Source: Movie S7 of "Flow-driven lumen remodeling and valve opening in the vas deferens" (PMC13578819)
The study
The authors expose the vas deferens of living, isoflurane-anaesthetised adult male mice, apply phenylephrine (PE, 10 µL of 10 mM in vivo) to its surface as a timed trigger of contraction, and image how the duct wall and the sperm in its lumen behave.

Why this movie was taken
It is one of a set of intravital two-photon movies of luminal sperm in the proximal vas deferens, taken before PE, about 2 min after and about 5 min after; this is the 5 min one. The mouse carries Pax2-LynVenus, which labels the plasma membrane of sperm and of epithelial cells (shown in greyscale). Orange arrows are velocity vectors computed by optical flow between consecutive frames; they are an overlay, not part of the tissue. Single panel. The printed clock runs from 0 to 50 sec, with 0 being the start of this clip and not the moment of PE application; 90 frames, so roughly 0.6 s apart if evenly spaced. Scale bar 50 µm.

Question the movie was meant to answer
How do the luminal contents move at this time after PE, in which direction or directions, how well aligned is the motion across the field, and does it change over time?

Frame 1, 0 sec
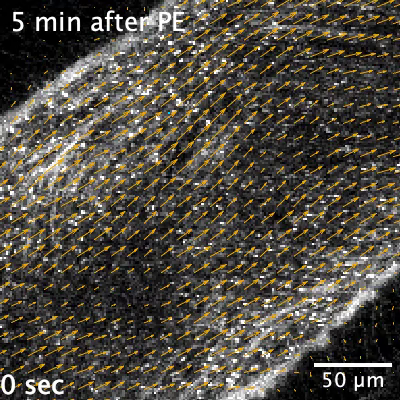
The vas deferens carries sperm from the epididymis toward the urethra. A thin epithelium lines its lumen, and thick smooth muscle surrounds it. Pax2-LynVenus marks membranes, so here epithelium forms the two bright borders, about 250 µm apart, while sperm packed between them give the speckled, streaky texture; the muscle should lie in the unlabelled dark zones outside. Sperm stored in this duct are known from other work to be largely quiescent, so bulk transport depends mainly on the wall. At emission, sympathetic noradrenaline acts on muscle α1-adrenoceptors, raising calcium and driving the sustained part of contraction (PMC11377391). Phenylephrine imitates that signal, and this clip asks what the contents do about five minutes later.

At this moment the luminal contents are being displaced together: nearly all vectors point the same way, roughly along the duct, with local differences in length. Such alignment over many sperm fits pushing by wall contraction or a pressure difference better than independent swimming. Vectors also cover parts of the epithelial borders, though often shorter there, so some of this motion may be the whole duct shifting as muscle contracts or the animal breathes. One frame cannot show whether flow is sustained or reverses, and nothing here identifies the urethral end.

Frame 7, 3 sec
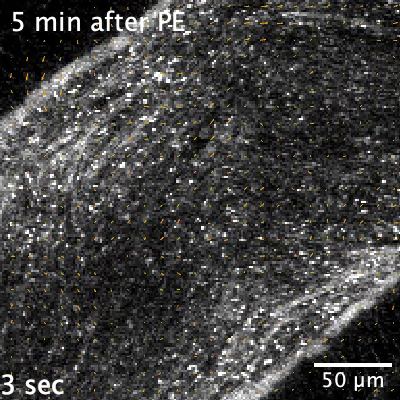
The push on the luminal contents fades and the sperm mass comes nearly to rest. Over about three seconds the vectors shorten steadily across the whole lumen while mostly keeping their shared direction, and by now only short, poorly aligned ones remain, no more coherent than those in the dark zone outside the epithelium. There is no clear reversal yet.

At this scale viscosity overwhelms inertia, so the contents cannot coast: a gradual slowdown means the driving force itself declined. Probably the muscle segment pushing on this column relaxed, or pressure evened out along the duct. The epithelial borders stay close to their places and the lumen does not visibly narrow, so that contraction may lie outside this field. Sperm slowing together across the field further argues against independent swimming. Breathing under isoflurane usually cycles faster than this decline, making it a less likely sole cause, though whole-duct movement is not excluded. Flow was therefore not steady here.

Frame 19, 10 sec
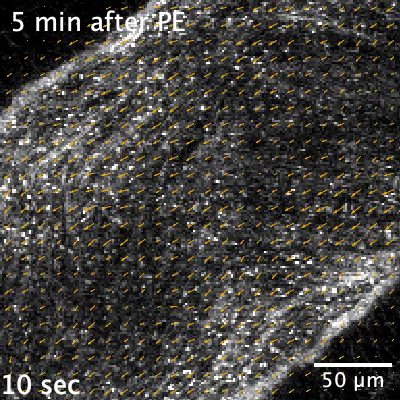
The sperm column stays almost still for about six seconds, then moves again as a unit. From 3 to 9 sec the vectors stay short and disordered, and the streaks of aligned sperm near the epithelium largely keep their arrangement, so few sperm are moving independently on this scale. Within about a second, by 10 sec, nearly all the contents are displaced along the duct in one direction. Stop and restart fits intermittent driving, probably renewed contraction of a muscle segment outside this field, since the lumen again does not obviously narrow.

The vectors are not consistently longer at mid-lumen than beside the epithelium, and they continue over the borders and, shorter, into the dark zones beyond. Flow past a stationary wall should slow next to it, so part of this step is probably the whole duct shifting, pulled by contracting muscle or an occasional deep breath. A dense sperm mass sliding as a plug could contribute. Net transport is not yet shown.

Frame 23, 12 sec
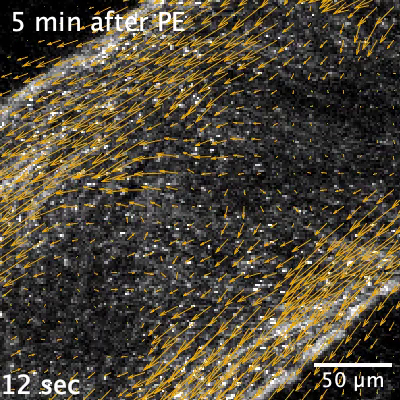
The sperm column now accelerates: the restart seen at 10 sec was the onset of a stronger surge. The shared direction along the duct holds while sperm displacement between frames grows from about 5 to 25 µm, reaching roughly 45 µm/s, so the driving force is still building. The epithelium slides roughly 10–20 µm the same way over these two seconds, so the wall does move, but the sperm travel about 50 µm. This adds luminal flow relative to the wall to the whole-duct shift suspected earlier. The lumen does not narrow; if anything the borders move very slightly apart, as though contents are being pushed in, so the force probably comes from muscle contracting elsewhere.

By 12 sec, long vectors remain beside both borders while mid-lumen vectors are short and disordered. The core is not jammed, however: its sperm texture can be followed from frame to frame and moves at least as far as the sperm beside the walls. The optical-flow overlay simply loses these fast sperm. Nearly equal speed across the lumen fits a dense mass sliding as a plug.

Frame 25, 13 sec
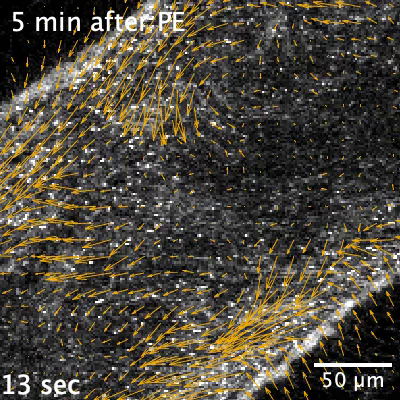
The surge peaks and the duct wall then starts to squeeze inward while sperm still move along the lumen. Just before 13 sec the whole column shifts roughly 40–45 µm between frames, about 80 µm/s, and both borders lie slightly further apart than at rest, as if the incoming contents distend this segment. In the last half second, vectors on the two epithelial borders turn toward each other and both borders shift several micrometres inward. Opposed wall motion cannot be whole-duct translation, so circular muscle around this segment is probably now contracting. That updates the earlier view that contraction lay outside this field, although a shift of the optical section across the curved duct could mimic narrowing.

The surge was already at full speed before the borders moved in, so its main drive is probably contraction elsewhere, which filled this segment first. A stretched, then contracting segment is what a travelling contraction would produce. Sperm near the borders veer inward, adding a transverse component. Mid-lumen vectors look short and disordered, but the core sperm still travel forward with the rest, so the jammed core can be set aside.

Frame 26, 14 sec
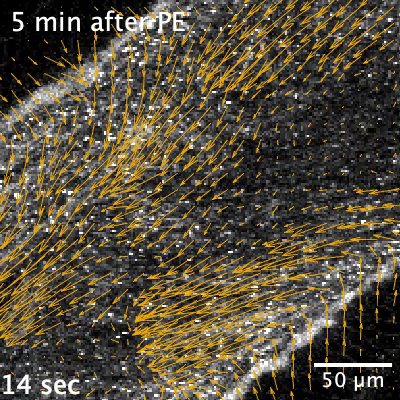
The circular muscle's squeeze on this segment strengthens, and the sperm move out along the duct in one direction. Both epithelial borders have now moved inward by roughly 8 to 10 µm in about a second, nearly perpendicular to the duct. That is about an 8% loss of width, or roughly 15% of cross-section if the duct narrows equally all round, so local squeezing now contributes substantially to the flow. A shifting optical section remains an alternative, but the sperm support true narrowing: those on the downstream side move about 10 µm further per frame than those upstream, close to what the volume expelled in between would require.

Sperm beside each wall head inward, then turn into the stream in the same direction as the earlier surge. A local squeeze alone should expel contents both ways, so probably contraction or higher resistance behind this segment blocks backflow. The stream is nevertheless slowing, from its peak of about 80 µm/s to roughly 30–50 µm/s, so the push from behind is fading even as this segment contracts. Disordered patches persist on both the upstream and downstream sides, but the sperm there still move forward.

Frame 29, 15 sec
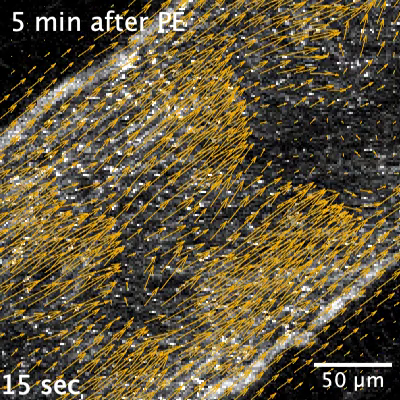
The luminal flow reverses: within about a second, the sperm column stops and then moves back along the duct, opposite to the 14 sec surge. Sperm motion along the duct falls to almost nothing while the walls are still moving inward, then builds to about 50 µm/s in the new direction across the lumen. With negligible inertia, this means the driving pressure gradient flipped. Contraction ahead of the earlier flow, or relaxation behind this segment, could do that. The lumen has reached its narrowest, about 10% below its resting width, and stays there, so local reopening is probably not drawing the sperm back.

The epithelium slides the same way, with one irregularity in the border shifting roughly 20 µm, so the whole duct contributes. Sperm inside the lumen move much further than the walls, so they also flow relative to them. The block to backflow I proposed at 14 sec was therefore transient at most. Contents probably shuttle, and net transport remains unproven. Disordered patches persist, but sperm there move back with the rest, so they are tracking failures.

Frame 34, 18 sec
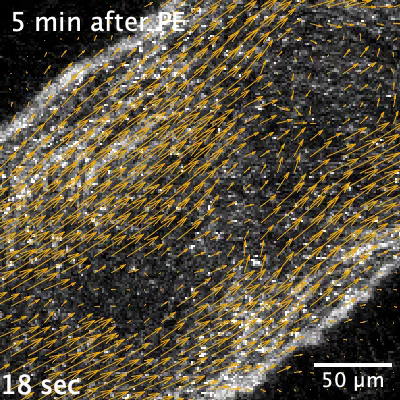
The reversed flow peaks near 16 sec at about 60 µm/s, then weakens as this segment reopens. Sperm keep moving along the duct in the direction established at 15 sec, but by 18 sec they have slowed to less than half that speed, so the driving pressure gradient is declining. Both epithelial borders have shifted outward by roughly 5 µm, undoing about half of the earlier squeeze, which fits relaxation of the local circular muscle, though a shifting optical section could contribute. Closing took about two seconds, whereas reopening is slower. Outward movement first shows at about 16 sec, roughly a second after the reversal, so relaxation here probably did not start the backflow, but it may now help draw sperm in.

The epithelium has nearly stopped sliding along the duct, especially on one side, while sperm beside it still move. That is the clearest evidence yet of luminal flow relative to the wall. As the flow slows, coherent vectors reappear in parts of the mid-lumen. A dim patch still has almost no vectors, but its sperm texture moves back with its neighbours, so this too is tracking failure rather than a jammed core.

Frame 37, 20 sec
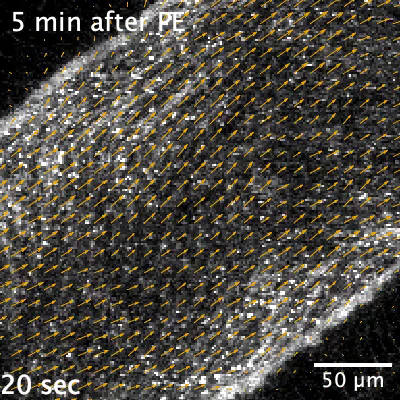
The reversed flow keeps decaying without changing direction, and the sperm now move as one well-aligned stream across the lumen. Their speed falls steadily from about 20 to 10 µm/s between 18 and 20 sec, so the driving pressure difference is probably running down as muscle tone changes slowly, rather than being cut off. One epithelial border drifts a further few micrometres outward at most, while the opposite one hardly moves and its small irregularity stays in place. Local reopening is therefore slowing, with the duct still somewhat narrower than before the squeeze, and the remaining motion is mostly luminal flow past an almost stationary wall.

As the sperm slow, the dim patch that lacked vectors at 18 sec fills with vectors matching its neighbours, as expected if the overlay had merely lost fast sperm there. Mid-lumen sperm move no further than those nearer the walls, which fits plug-like sliding of a dense sperm mass.

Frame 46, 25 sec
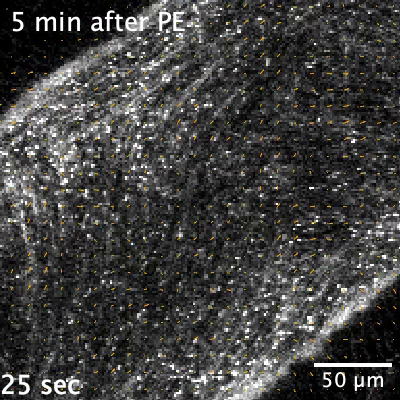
The backflow runs out and the sperm column comes to rest for a second time. The vectors roughly halve within about a second, keep their direction as they shrink, and by 23 sec are too short and disordered to show any shared flow. This stillness lasts to 25 sec, with no rebound, so the pressure along the duct has probably evened out while the muscle is between contractions. Phenylephrine thus appears, at this stage, to be accompanied by intermittent rather than sustained driving. Both epithelial borders end a few micrometres further out in places, nearly back to the width before the squeeze.

The column has not returned to where it started. Forward movement during the surge and squeeze totals roughly 165 µm, while the backflow has carried sperm about 215 µm. Recognisable sperm texture accordingly lies about 35–50 µm further along in the backflow direction than during the first rest, while the walls are back in place. One cycle therefore left a net shift in the backflow direction, at least in this plane.

With the column quiet, streaks of sperm stay in place along one wall, while on the side the backflow came from others run across the duct. The sperm therefore lie in locally aligned domains, perhaps bent by earlier shear, and do not visibly disperse by swimming.

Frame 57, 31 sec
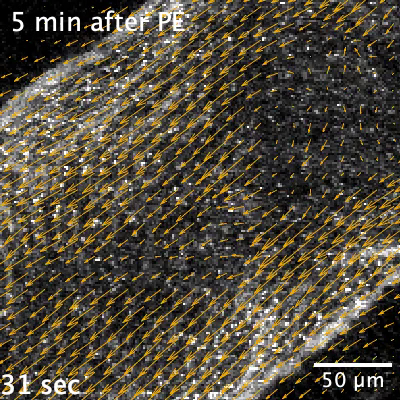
The sperm column, after about six seconds at rest, is driven forward again in the same direction as the 10–14 sec surge and opposite to the backflow. Vectors stay short until 29 sec, become uniform along the duct by 30 sec, then lengthen several-fold by 31 sec. The two forward onsets are about 20 seconds apart, so muscle near this segment probably contracts in repeated bouts, though two events do not establish a rhythm.

Contraction again probably begins outside this field: the epithelium slides with the stream, but its borders do not squeeze inward. Sperm near the walls outpace the epithelium, so luminal flow adds to whole-duct movement. The cross-duct streaks have disappeared from their earlier place, suggesting that flow carried or sheared that domain away.

The dim upstream core tracked coherently at 30 sec but is disordered now, as faster motion produces when optical flow loses the sperm. Forward drive has resumed from a column that the first cycle left shifted the other way.

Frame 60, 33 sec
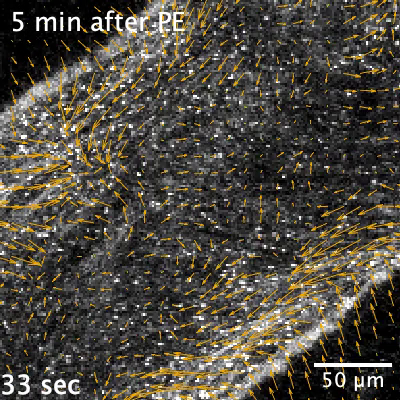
The forward surge reaches full speed and the circular muscle then begins to squeeze this segment. At 32–33 sec the whole column shifts about 40–47 µm between frames, roughly 80 µm/s, as in the first surge, and the borders again stand slightly further apart than at rest, as if the incoming contents distend the duct. By 33 sec, both epithelial borders and the tissue outside them move inward, opposing each other by several micrometres, so whole-duct sliding alone cannot explain it, though a shifting optical section could contribute.

The vectors now suggest opposing currents, with some pointing backward near one wall and upstream. That is probably not real: the sperm texture can still be followed forward in every part of the lumen, at nearly the same speed, so the overlay has lost the fastest sperm rather than recorded a reversal. The pressure gradient has not flipped yet.

The order matches the first cycle: forward surge first, local squeeze afterward, again about 20 seconds apart. That strengthens the case for repeated contraction bouts, with the squeeze possibly spreading into this segment from elsewhere.

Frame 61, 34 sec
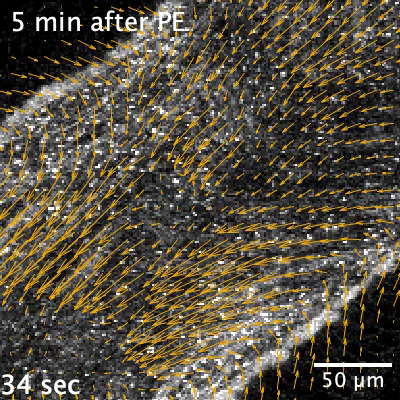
The forward stream slows sharply while the circular muscle keeps squeezing this segment. Sperm still move forward across the lumen, but at roughly 30 µm/s, well under half the speed of half a second earlier, so the drive from behind is failing as this segment contracts. The vectors, now short enough for the overlay to follow, again agree on one direction.

Both epithelial borders have moved a further 4–6 µm inward, narrowing the duct by another 4%, or about 9% since the squeeze began, though a shifted optical section could add to that. The walls also drift slightly backward while the sperm beside them move forward, so whole-duct sliding cannot produce this stream. Sperm travel somewhat further downstream than upstream, as expected if the squeeze adds expelled contents along the segment. Outflow on one side only again suggests contraction or higher resistance upstream.

Squeeze plus one-way stream repeats 14 sec, supporting a repeated sequence; whether backflow follows is still open. The disordered downstream patch, bounded abruptly by the longest vectors, is probably tracking failure.

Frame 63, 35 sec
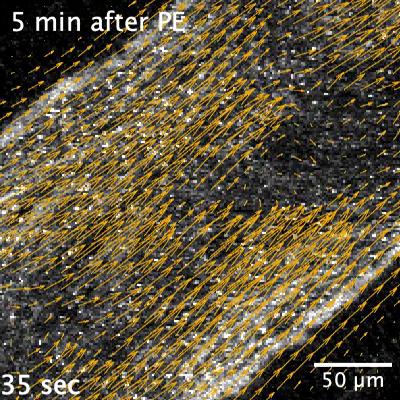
The sperm column reverses again: the forward stream of 34 sec gives way within about half a second to motion back along the duct, which then strengthens across most of the lumen. This answers the question left open at 34 sec. Forward surge, local squeeze and backflow have now occurred in that order twice, with reversals about 20 seconds apart, so bouts of muscle contraction probably shuttle the contents, though two cycles do not establish a rhythm.

At first the lumen, borders and adjacent outer tissue move back at similar speeds, largely a whole-duct shift. By 35 sec a step in one border has slid roughly 15–20 µm, while sperm now move about twice as far per frame as the walls, so luminal flow has joined it. One border still moves partly inward as reversal begins and the lumen stays at its narrowest, so local reopening did not start the backflow. The dim core tracked coherently at onset but not now, although its sperm still move back with the rest, so this is tracking failure.

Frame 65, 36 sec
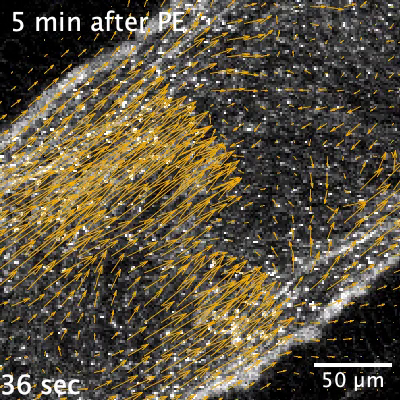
The backflow strengthens while this segment begins to reopen, so relaxing circular muscle may now help draw sperm in. Over about a second, vectors lengthen through the mid-lumen on the side the backflow comes from and keep their direction along the duct. Both epithelial borders shift outward by a few micrometres, more clearly on one side, and motion in the outer tissue gains an opposed outward component, which simple whole-duct sliding cannot give, though a shifted optical section could. As in the first cycle, reopening follows reversal by about a second, too late to have started it.

On the side the backflow heads toward, short, swirling vectors now fill most of the lumen, bounded abruptly by the longest ones. Sperm arriving at that speed could not simply stop there without piling up or leaving the plane, and the sperm texture in that region in fact moves back at about the same 55–60 µm/s as elsewhere. The swirls are therefore tracking failure in fast flow, not real eddies or a blockage.

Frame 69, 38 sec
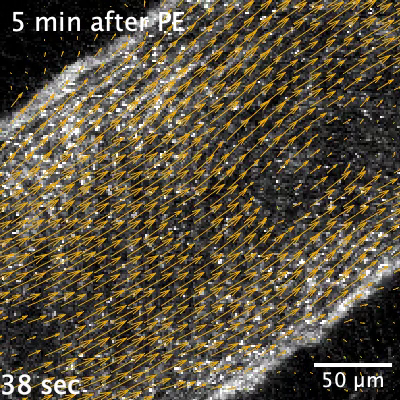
The backflow passes its peak and starts to decay as this segment reopens. Sperm keep moving back along the duct, but they have slowed by more than half by 38 sec, so the driving pressure difference is falling. Both epithelial borders have moved outward by a further 3–4 µm in about two seconds, which fits continued relaxation of the local circular muscle, though a shifted optical section could add to it. Sperm on one side of the lumen angle slightly toward the nearby wall, as they might when filling a widening segment.

The outer tissue has almost stopped while sperm still stream past slower walls, so the remaining motion is mostly luminal flow rather than whole-duct sliding. As the sperm slow, the large swirling region fills with aligned vectors, leaving only a small dim patch. This strongly supports tracking failure over eddies or blockage.

Reversal to weakening again takes about three seconds, as at 15–18 sec, so the second cycle still resembles the first.

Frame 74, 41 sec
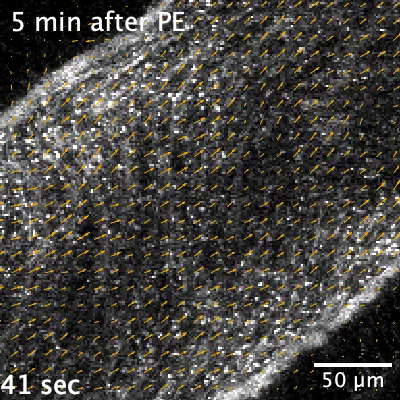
The backflow keeps running down without changing direction, so the pressure difference driving it is probably dissipating gradually as muscle tone falls. Sperm vectors shorten steadily from 38 to 41 sec, to less than half their length, and the column still moves as one well-aligned stream. The epithelial borders drift only a few micrometres further outward at most, and the step in one border hardly slides, so most of this motion is luminal flow past a nearly stationary wall. Sperm beside one wall still angle toward it, consistent with slight residual widening.

The last dim patch gains vectors matching its neighbours within about a second as flow slows, again favouring tracking failure over blockage. Vectors are then similar in length across much of the lumen, which fits plug-like sliding of densely packed sperm.

This slow decay repeats 18–20 sec. The column has not yet stopped, but the backflow has already carried sperm roughly 200 µm, more than the 160 µm or so of the preceding forward movement, so this cycle too is leaving a net shift in the backflow direction.

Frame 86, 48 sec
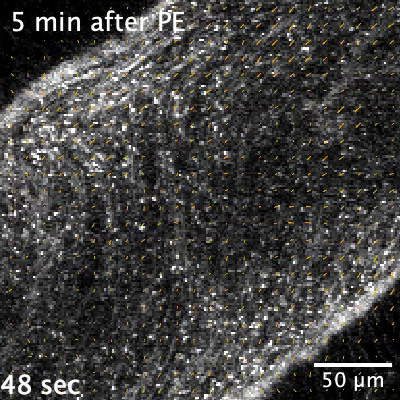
The backflow runs out, the sperm column rests for a third time, and a weak forward drift then begins. Vectors shrink sharply by 42 sec and are short and disordered from 43 to 46 sec, with no abrupt rebound, so pressure along the duct has probably evened out again. The epithelial borders end only a few micrometres further out.

By 47–48 sec short vectors lean forward, opposite to the backflow, in the lumen and parts of the walls and outer tissue. This is probably partly whole-duct shift and perhaps the start of a third bout, 17–20 seconds after the last. It is not yet strengthening steadily and remains weakest downstream.

At rest, cross-duct streaks of sperm are visible again, but about 50 µm further along in the backflow direction than at 25 sec. Much of the other recognisable texture has shifted by a similar distance, while the walls are back in place, and this agrees with the excess of backflow over forward movement. The domain was therefore probably carried out of view and back past its start with little mixing, leaving the column about 50 µm further on after this cycle, as after the first.

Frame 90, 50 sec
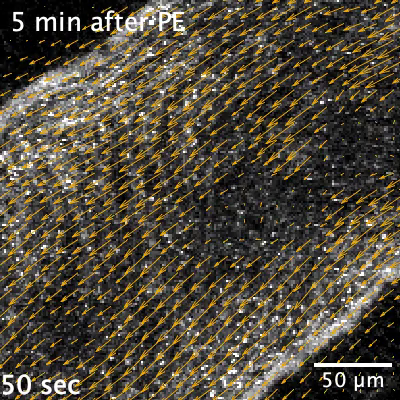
The sperm column surges forward a third time: the weak drift at 48 sec was the start of another bout. Vectors lengthen steadily over about two seconds, strongly aligned along the duct in the direction of the first two surges. Onsets near 10, 30 and 48–49 sec make a recurrent, roughly 20-second driver, probably repeated muscle contraction, more convincing, though three are few.

The epithelium slides the same way without clear inward movement, so contraction again probably begins outside this field. Vectors at the walls and in outer tissue are shorter than most luminal ones, so flow again adds to whole-duct shift. A cluster of cross-duct streaks moves forward roughly as a group, favouring carriage of intact domains over dispersal. The upstream core loses coherent vectors only as flow quickens, again suggesting tracking failure.

The clip ends before any third squeeze or backflow. At this stage, the contents alternate between aligned surges, reversals and rests; in the two complete cycles backflow outran the surge, and the urethral direction remains unproven.

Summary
The vas deferens moves its dense, largely passive sperm mass by contracting the surrounding muscle. Epithelium and sperm are labelled here, so muscle activity is inferred from wall movement. About five minutes after PE, this segment works in bouts. The contents surge in one direction ("forward", only a label) from about 10 and 30 sec, reaching roughly 80 µm/s. The duct first widens slightly, then squeezes within about two seconds (13–15 and 33–35 sec), each border moving in by about 10–13 µm so that the 250 µm duct loses about 10% of its width. The flow reverses at 15 and 35 sec and peaks at about 60 µm/s. The lumen reopens over five seconds or more as backflow decays, and the sperm rest at about 23–29 and 43–46 sec. A third surge starts near 48 sec, and the clip ends before its squeeze. The opening motion runs in the backflow direction and stops by 3 sec, so it is probably the tail of an earlier cycle. The duct slides too, by 10–20 µm, but sperm travel much further, so true luminal flow dominates. Surges precede the local squeeze and reversals precede reopening by about a second, so the initial drive probably lies outside the field.

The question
The contents move back and forth along the duct, nearly as a plug, with the core at least as fast as the edges. Alignment is high during surges and backflow, is disturbed near the walls during squeezes, and is lost at rest (3–9, 25 sec). Disordered patches and apparent opposing currents in fast flow (12, 33, 36 sec) are failures of the vector overlay, because sperm texture there still moves with the rest. Motion clearly changes over time and reverses. It is not symmetrical: in each full cycle about 165 µm forward is followed by about 215 µm back, leaving the column roughly 50 µm further in the backflow direction. In the companion movies, sperm before PE show only small disordered movements with no squeeze, and at two minutes they flow one way for 37 sec, in the same direction in the image as the backflow here. The bouts are thus associated with PE, but one clip per time point does not prove cause, and nothing identifies the urethral end.

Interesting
Bouts recur about every 20 seconds in the same order: surge, squeeze, reversal, decay, rest. This could reflect rhythmic muscle activity; pacemaker-like cells have been suggested in the vas (PMC3749770). Deep breaths could contribute, although the pre-PE clip shows no such squeeze. Confidence is moderate, with two full cycles. Longer recordings with respiration and muscle calcium imaging would test it.

The segment widens slightly before it squeezes, forward flow persists during squeezing, and reversal begins before reopening. A contraction travelling through this segment, followed by pressure from tissue ahead, could explain all three. Confidence is moderate for true narrowing, since at 14 sec the flow speeds up along the segment by about the volume expelled, and low for the travelling wave. Volumetric imaging at two or more sites along a duct of marked orientation would show where contraction starts and travels.

Streaks of sperm lying across the duct at 25 sec leave during the next cycle and return about 50 µm further along. Shuttling may therefore work as a ratchet, moving intact domains a short way per bout with little mixing, perhaps continuing more weakly the one-way transport seen at two minutes. Confidence is moderate for the net shift in this plane and low for the link. Photoconverting a patch of sperm and following it over several cycles would test this.

